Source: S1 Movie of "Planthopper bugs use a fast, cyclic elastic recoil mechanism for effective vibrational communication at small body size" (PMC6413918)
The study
The authors examine the anatomy and motion of a paired organ at the junction of the metathorax and abdomen, spanning the first two abdominal segments, in planthopper bugs (Hemiptera: Fulgoromorpha). They combine microscopy, X-ray microtomography, high-speed video and laser vibrometry to ask how these small insects make vibrations that travel through plants.

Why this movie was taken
To film the organ in a live adult male Agmatium-group model species, Agalmatium bilobum (Issidae). Fore and hind wings were cut off to expose the organ; the male then rested one hour on its host plant. Signalling was stimulated by playing back recorded planthopper vibrations. Colour camera on a stereomicroscope, 100 frames per second; no stain or marker. Views follow one another: lateral (movie time 0-10 s), caudal (10-15 s), dorsal (15-20 s). Printed titles include "Planthopper vibration" and "Zoomed in, dorsal view". Playback speed relative to real time is not stated, and many frames are repeats. No scale bar is seen in the first and last frames.

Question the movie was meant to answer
Which parts of the body and of this organ move while the male signals, in what directions, and with what timing?

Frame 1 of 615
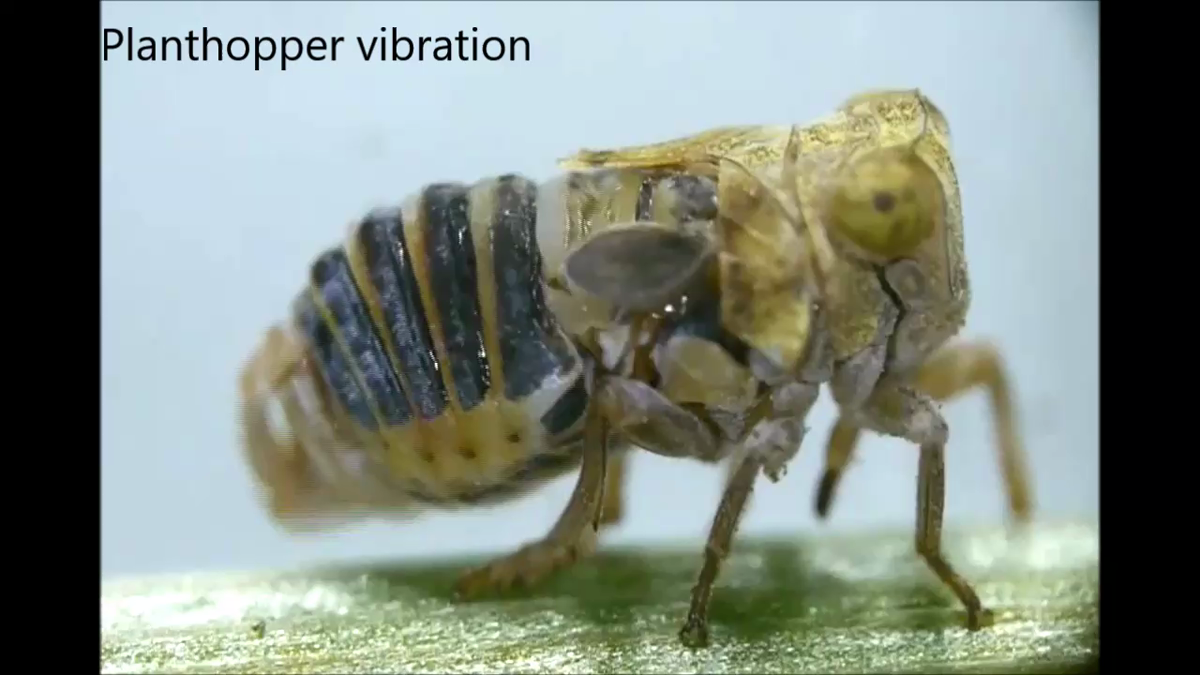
This male planthopper signals by shaking his abdomen against a braced thorax; in a related planthopper, abdominal vibration reaches the plant through the legs [PMC9355092]. The organ at issue lies at the waist, where the metathorax meets the first two abdominal segments, and cutting off the wings has exposed this region. Planthopper "snapping organs" are classed as elastic recoil devices, which give signals that muscle action alone could not [PMC10890781]: muscle would load flexible cuticle, whose recoil then moves the abdomen. The muscles are internal, so this film can test only the outward result: which plates move, which way, and in what order.

He appears to be signalling already. His head and thorax are sharp and his feet are planted on the stem, while the lower part of the genital capsule and the belly have smeared, comb-like edges, as expected if the abdomen moved during the exposure. The tergites along his back are crisp even far from the waist, so the smear does not yet show a lever; a camera reading line by line may simply have caught only the start or end of a stroke. The abdomen is held clear of the stem, so the legs are the probable route into the plant, rather than drumming. One frame cannot give direction or rhythm, and the unstated playback speed will limit any estimate of real frequency.

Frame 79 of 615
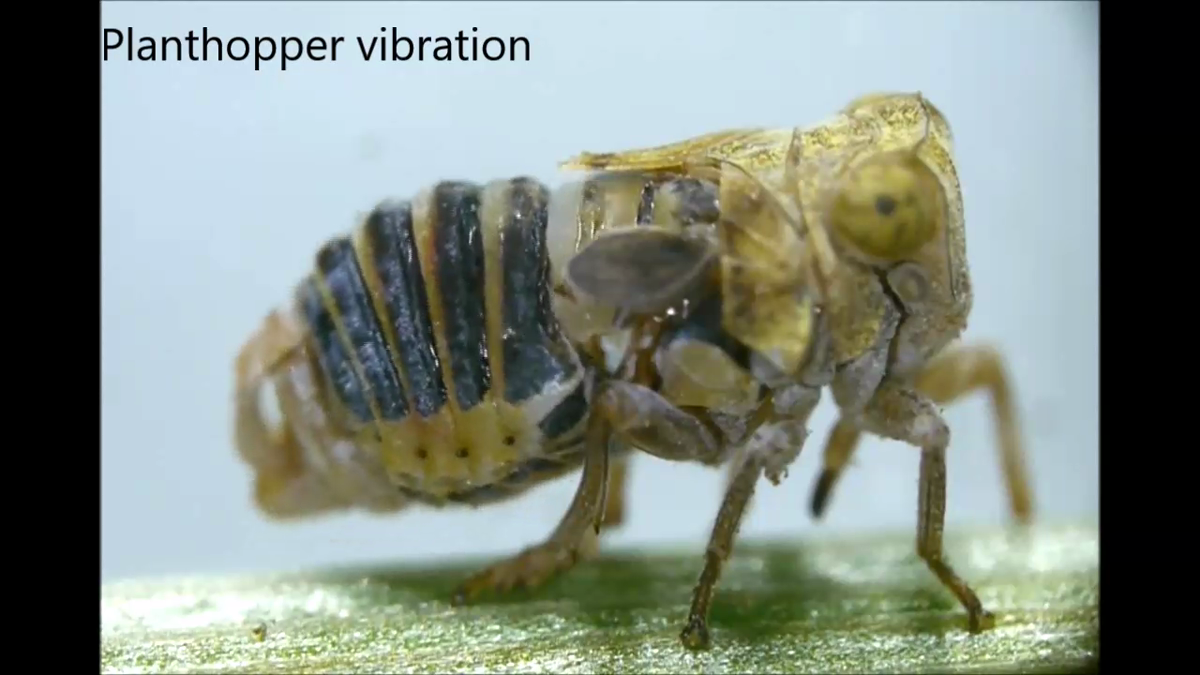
The male jerks his abdomen up and drops it again in a regular series, about eight times by now, or roughly three strokes per second of movie time. Each rise tips the abdomen about its narrow base by about 4 degrees as a nearly stiff body: the genital capsule swings up and back by about 6% of the abdomen's length, the upper edges of the dark tergites move toward the thorax, and the spiracles on the flank swing back almost as far as the tergite edges move forward. These opposite shifts place the pivot partway up the waist, above the spiracles, so the dorsal plates of the first segments must shorten or fold to allow it.

The rise is brief. He is fully raised at this moment, but between strokes he lies in the lowered posture. Some strokes show doubled, comb-like edges, which interlaced video produces when the abdomen changes posture between half-images, so the shift is fast, although its real speed is unknown. The feet hold their places and the thorax does not measurably move with the stroke, as expected if the legs carry the reaction force into the stem. Elastic recoil could drive the shift, but direct muscle pull remains possible here.

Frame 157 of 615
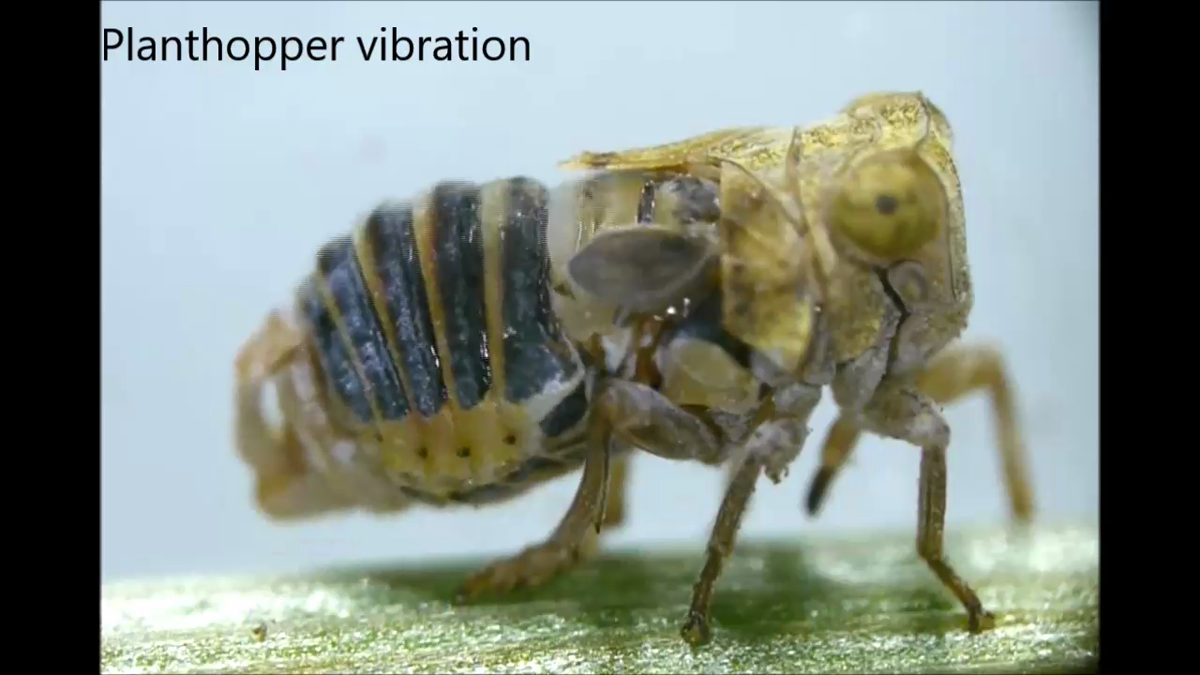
The male repeats the same up-and-down stroke about eight more times and is raised again now, so the tilt is reversible and cyclic, as a vibrating lever requires. Each time the capsule climbs by the same amount, the upper tergites shift toward the thorax and the spiracles swing back; each time all of them return. Such constant stroke size suggests fixed end points, set by the shape and stiffness of the cuticle or by muscles that stop at the same length.

The current rise has just finished: the tergites' uppermost edges are combed and the pale plates just behind the metathorax, where the organ lies, have smeared highlights, whereas the capsule and spiracles, recorded slightly later in the same frame, are already sharp in the raised position. The whole rise is therefore quick compared with one video frame. Muscles or recoiling cuticle could be extending this dorsal hinge. He spends most of each cycle lowered, about three quarters of the time or more, which would leave time to load an elastic store, but no loading movement is visible.

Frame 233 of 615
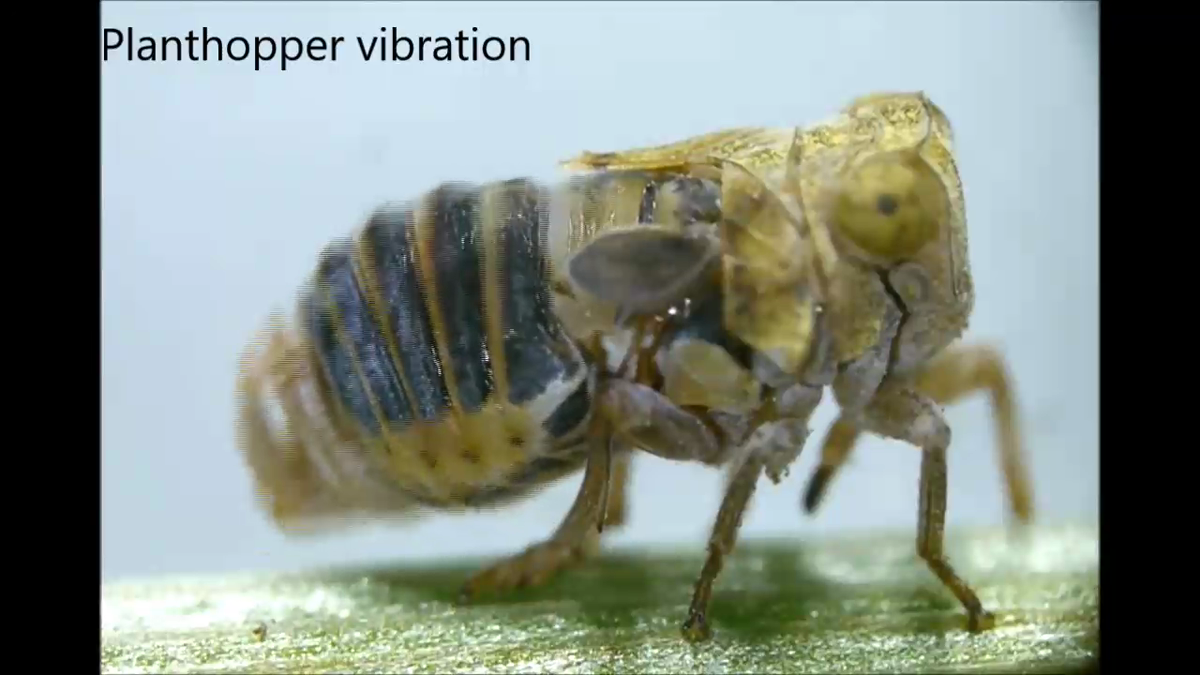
The male keeps his rhythm, about eight more strokes at an even spacing of roughly a third of a second of movie time, and is caught in another stroke now. He reaches the full raised posture each time it is sharply recorded, but only for a moment, and then rests lowered until the next jerk. A smooth oscillation would linger at both extremes, so this uneven cycle favours quick jerks out of a resting or loading posture. In several strokes, as now, the combing runs through the whole abdomen because one half-image shows it raised and the other lowered, so the direction of travel at this instant cannot be read.

The abdomen moves largely as one body: even the spiracles smear, swinging opposite to the upper tergites, as a pivot above them requires. Streaked highlights on the pale plates at the waist suggest that this cuticle tilts or flexes with each stroke, as elastic storage would require, although muscle alone could do the same. The thorax and feet stay in place during the strokes, bracing them against the stem.

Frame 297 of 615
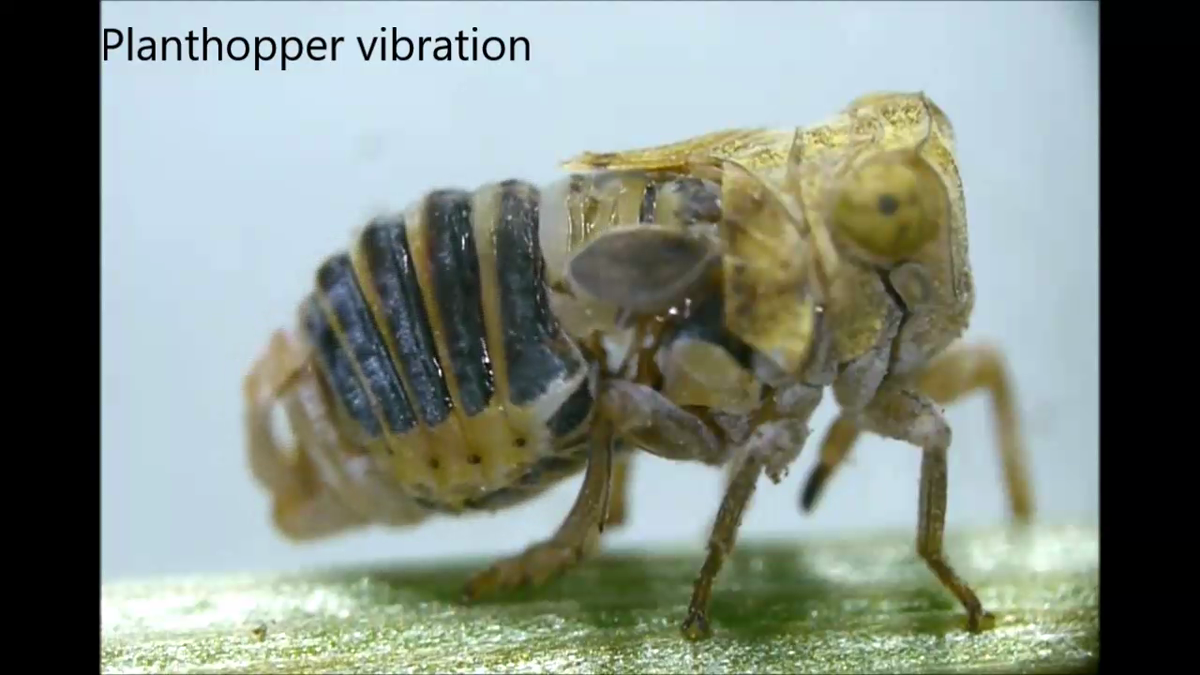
The male goes on stroking, about six more times at the same spacing, and the last stroke ends just before this moment. He is now in the lowered posture, but no longer than in earlier gaps between strokes, so this is the ordinary interval of his rhythm and not a pause. The spiracles and capsule return to the same place after each stroke, as expected of a stable equilibrium set by cuticle stiffness and resting muscle tone; a held, cocked state would look alike.

The pale plates at the waist regain crisp highlights whenever the tergites stop, which supports their moving with the strokes. The feet stay planted and the thorax does not shift with the stroke, so the braced stance outlasts each jerk. The raised fraction of the cycle stays small, so the male delivers short pulses separated by longer rests. Any muscle contraction or elastic recoil inside remains hidden.

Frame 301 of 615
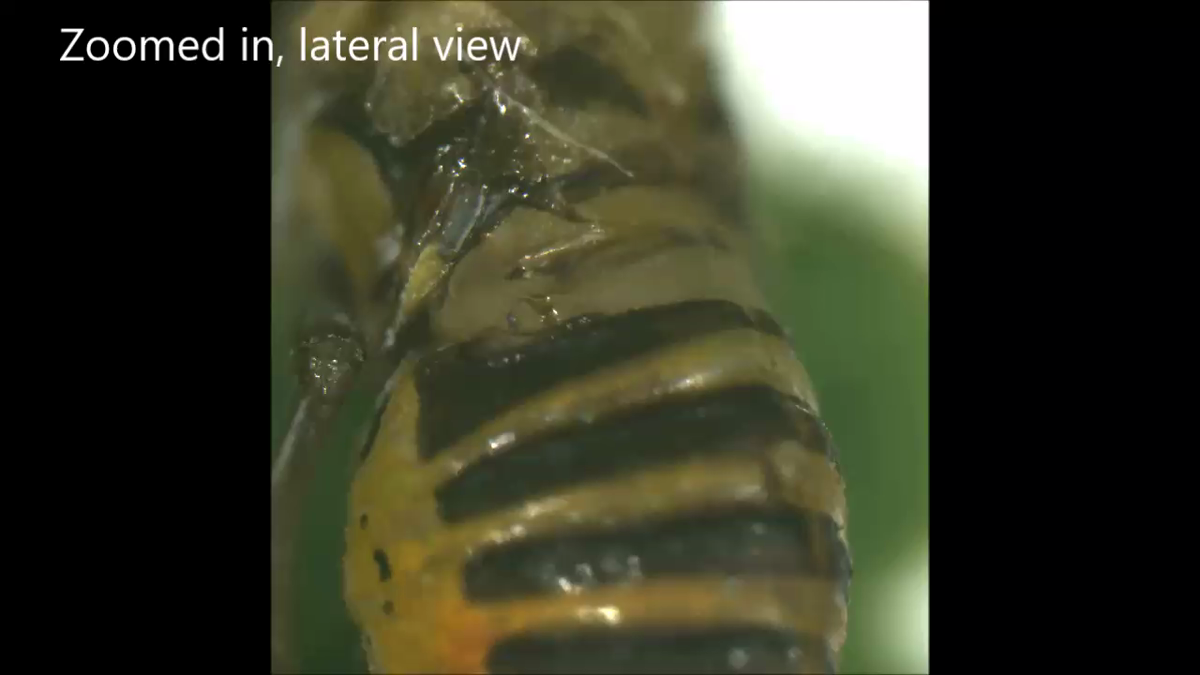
The male's abdomen narrows into a waist of pale, creased cuticle that joins the metathorax to the stiff dark tergites, the arrangement a hinge would need. The film has cut to a closer lateral view with the head end up, probably a separate take, as the dark flap that covered part of the waist is gone. The change in posture is therefore not a movement.

The folds and ridges of the first segments' dorsal plates suggest where cuticle could flex and store energy. Toward the belly, a glossy, translucent strut and a small yellow plate bridge thorax and abdomen. They may belong to one side of the paired organ, and they sit slightly dorsal to the line of the spiracles, loosely supporting a pivot above them, although their identity is a guess. The tergites and highlights are sharp, with no combing, so no stroke is visible yet. The test is whether these waist parts move before, or together with, the tergites.

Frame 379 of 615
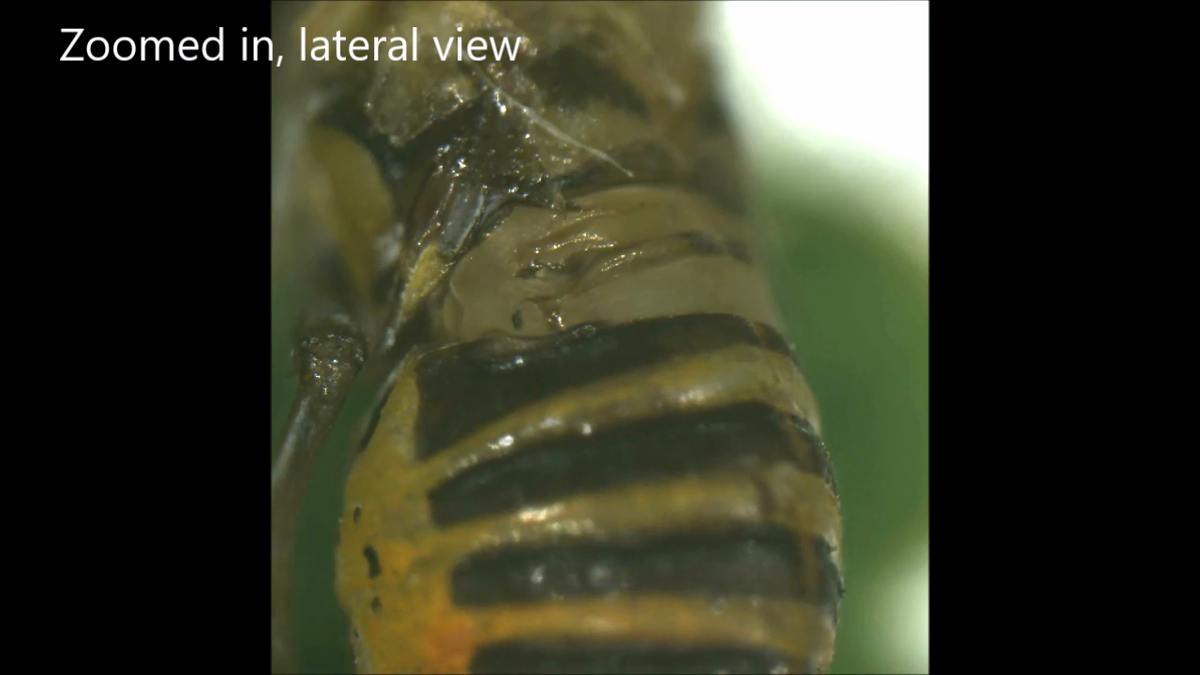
The male rocks his abdomen between two postures, and the flexible dorsal cuticle of the first segments changes shape with each stroke. He starts raised, drops, and then rises and drops three more times before the present lowered posture. When he lowers it, the dorsal edge of the first dark tergite moves away from the thorax while the spiracles swing bellyward and headward, a turn of about 3.5 degrees. The lower end of that tergite hardly moves, which places the pivot there, just dorsal to the spiracle line. The pale plates lengthen and their oblique ridge opens into several folds; when he raises it, they shorten and crease again.

Both postures are sharp when reached, but the raised one is brief and the lowered one fills about three quarters of the cycle, as in the wider view. The change between them takes no more than one or two sampled images, in which the tergites and plates are smeared together. That speed suits a snap between two stable shapes, but the unstated playback speed leaves a quick muscle-driven swing possible. The translucent strut and yellow plate barely shift, so they may brace the pivot. Whether muscle or recoil drives either stroke cannot be resolved here.

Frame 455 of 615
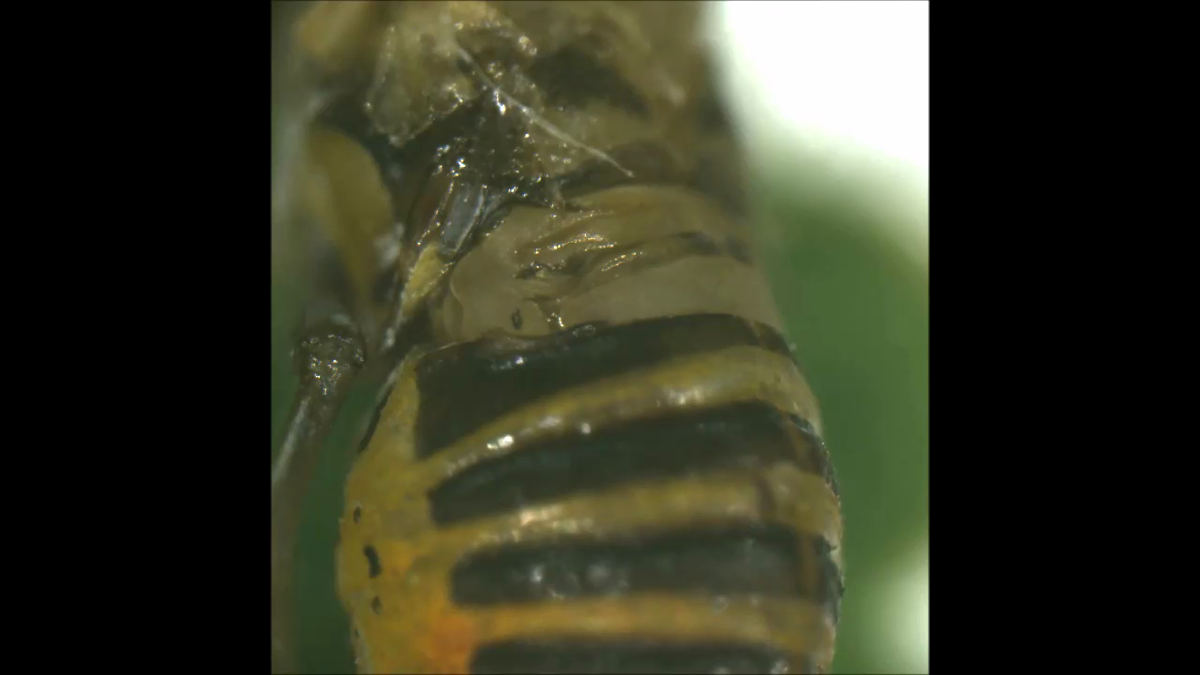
The male goes on rocking his abdomen and ends lowered, having risen and dropped back three times at an even spacing of about 0.8 seconds of movie time. His first-segment dorsal plates take the same two shapes each time: a shorter, single oblique ridge when the abdomen is up, several glinting folds when it is down. Cuticle that refolds along the same lines is probably built with weak lines between stiffer areas, which would suit repeated elastic bending, though stops set by muscle would also return it to the same place.

On raising, the dorsal tergite edges move headward while their lower ends and the spiracles swing dorsally, as one stiff body turning about the pivot near the first dark tergite's lower end. The strut and yellow plate stay nearly still. In two smeared images caught partway up, the rear pale plate and the first dark tergite had covered about the same share of their travel, so no lead by the waist is visible, although blended exposures could hide a short one. The raised posture again lasts far less than the lowered one. A steady rhythm is therefore shown in movie time, but its real rate, and whether each rise is an elastic snap, remain open.

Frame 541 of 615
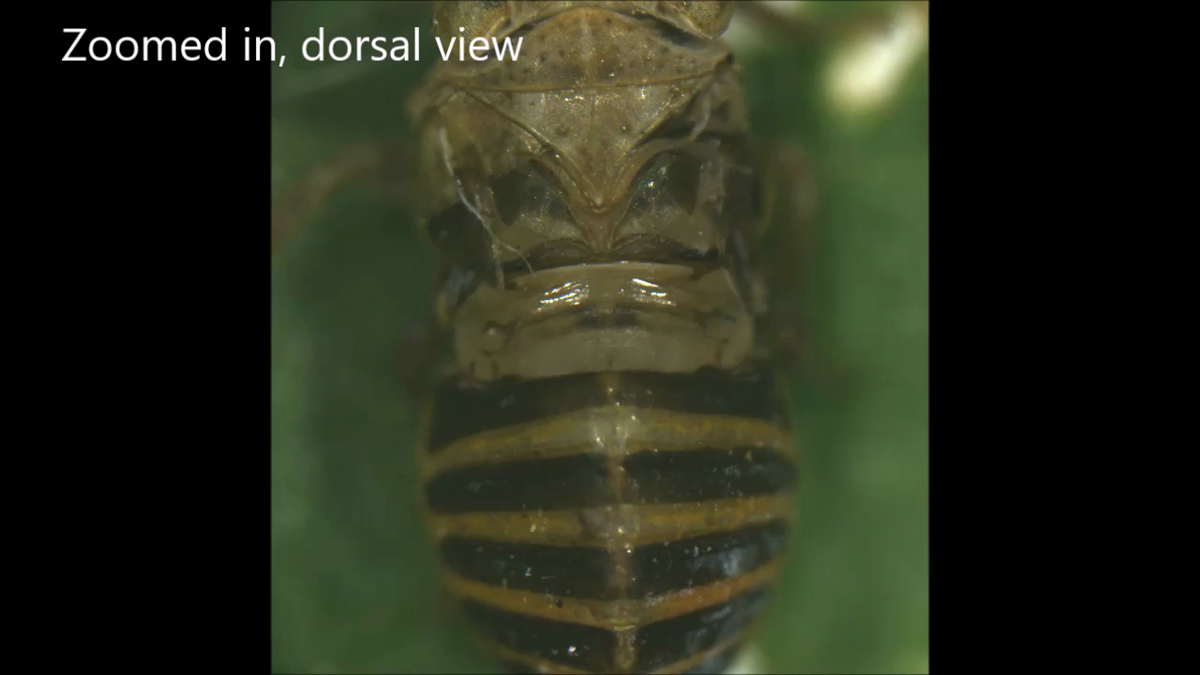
The male appears to work both sides of his waist together, so the abdomen pitches up and down without swinging sideways. The film has cut to a dorsal view, probably another take, so the change in posture is not a movement. Twice here the paired glints on the first segments' pale dorsal plate nearly vanish on both sides of the midline in the same sampled image, and later return together in the same places. Glossy cuticle loses its glint when it tilts or changes curvature, so this plate probably deformed and recovered symmetrically, as expected if the muscles of the paired organ act in synchrony.

Each loss comes with a clear headward shift of the rear pale plate and of the dark tergites behind it, while the scutellum, the thorax and the plate's front edge hold still, so the cuticle between them shortens or folds. In the side view, raising moved the dorsal tergite edges headward too, so lost glints mark the rise. The tergites stay on the midline, with almost no sideways shift. The male is raised only briefly and glinting, and so lowered, for most of the time, including now. A delay between the sides shorter than one sampled image would be missed.

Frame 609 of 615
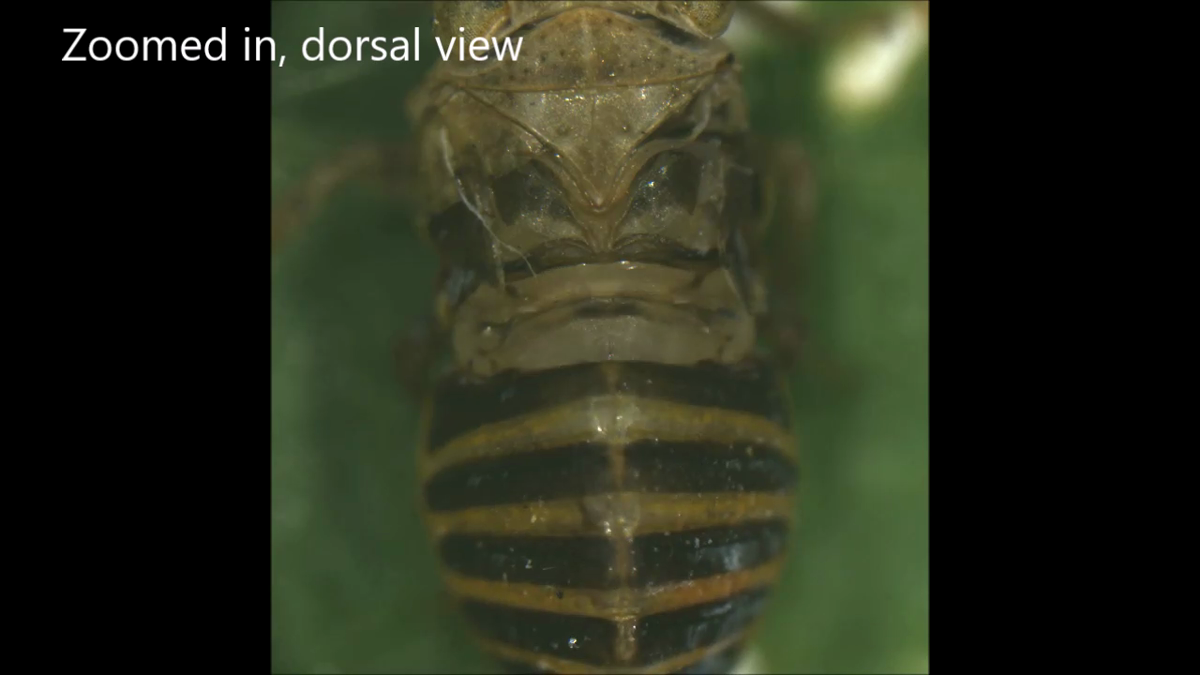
The male keeps pitching his abdomen and ends in what is probably the raised posture. His first-segment dorsal plate loses its paired glints three times, the last time now, and regains them in between, at intervals of roughly one second of movie time. Each loss comes with the same headward shift of the rear pale plate and the dark tergites behind it, while the front edge at the metathorax stays put, so the flexible cuticle between them shortens or folds by the same amount in every rise.

Left and right glints switch together, also in the images caught partway, where both sides have dimmed by a similar amount, and the tergites shift headward almost equally on the two sides of the midline. This supports synchronous action by the paired organ, although a brief lag could be missed. The partway images are few and smeared, and the plate settles only into two shapes, of which the lowered one lasts much longer. That suits a quick snap out of a resting shape but does not prove one: muscle-driven cycling remains possible, and true frequency stays unknown.

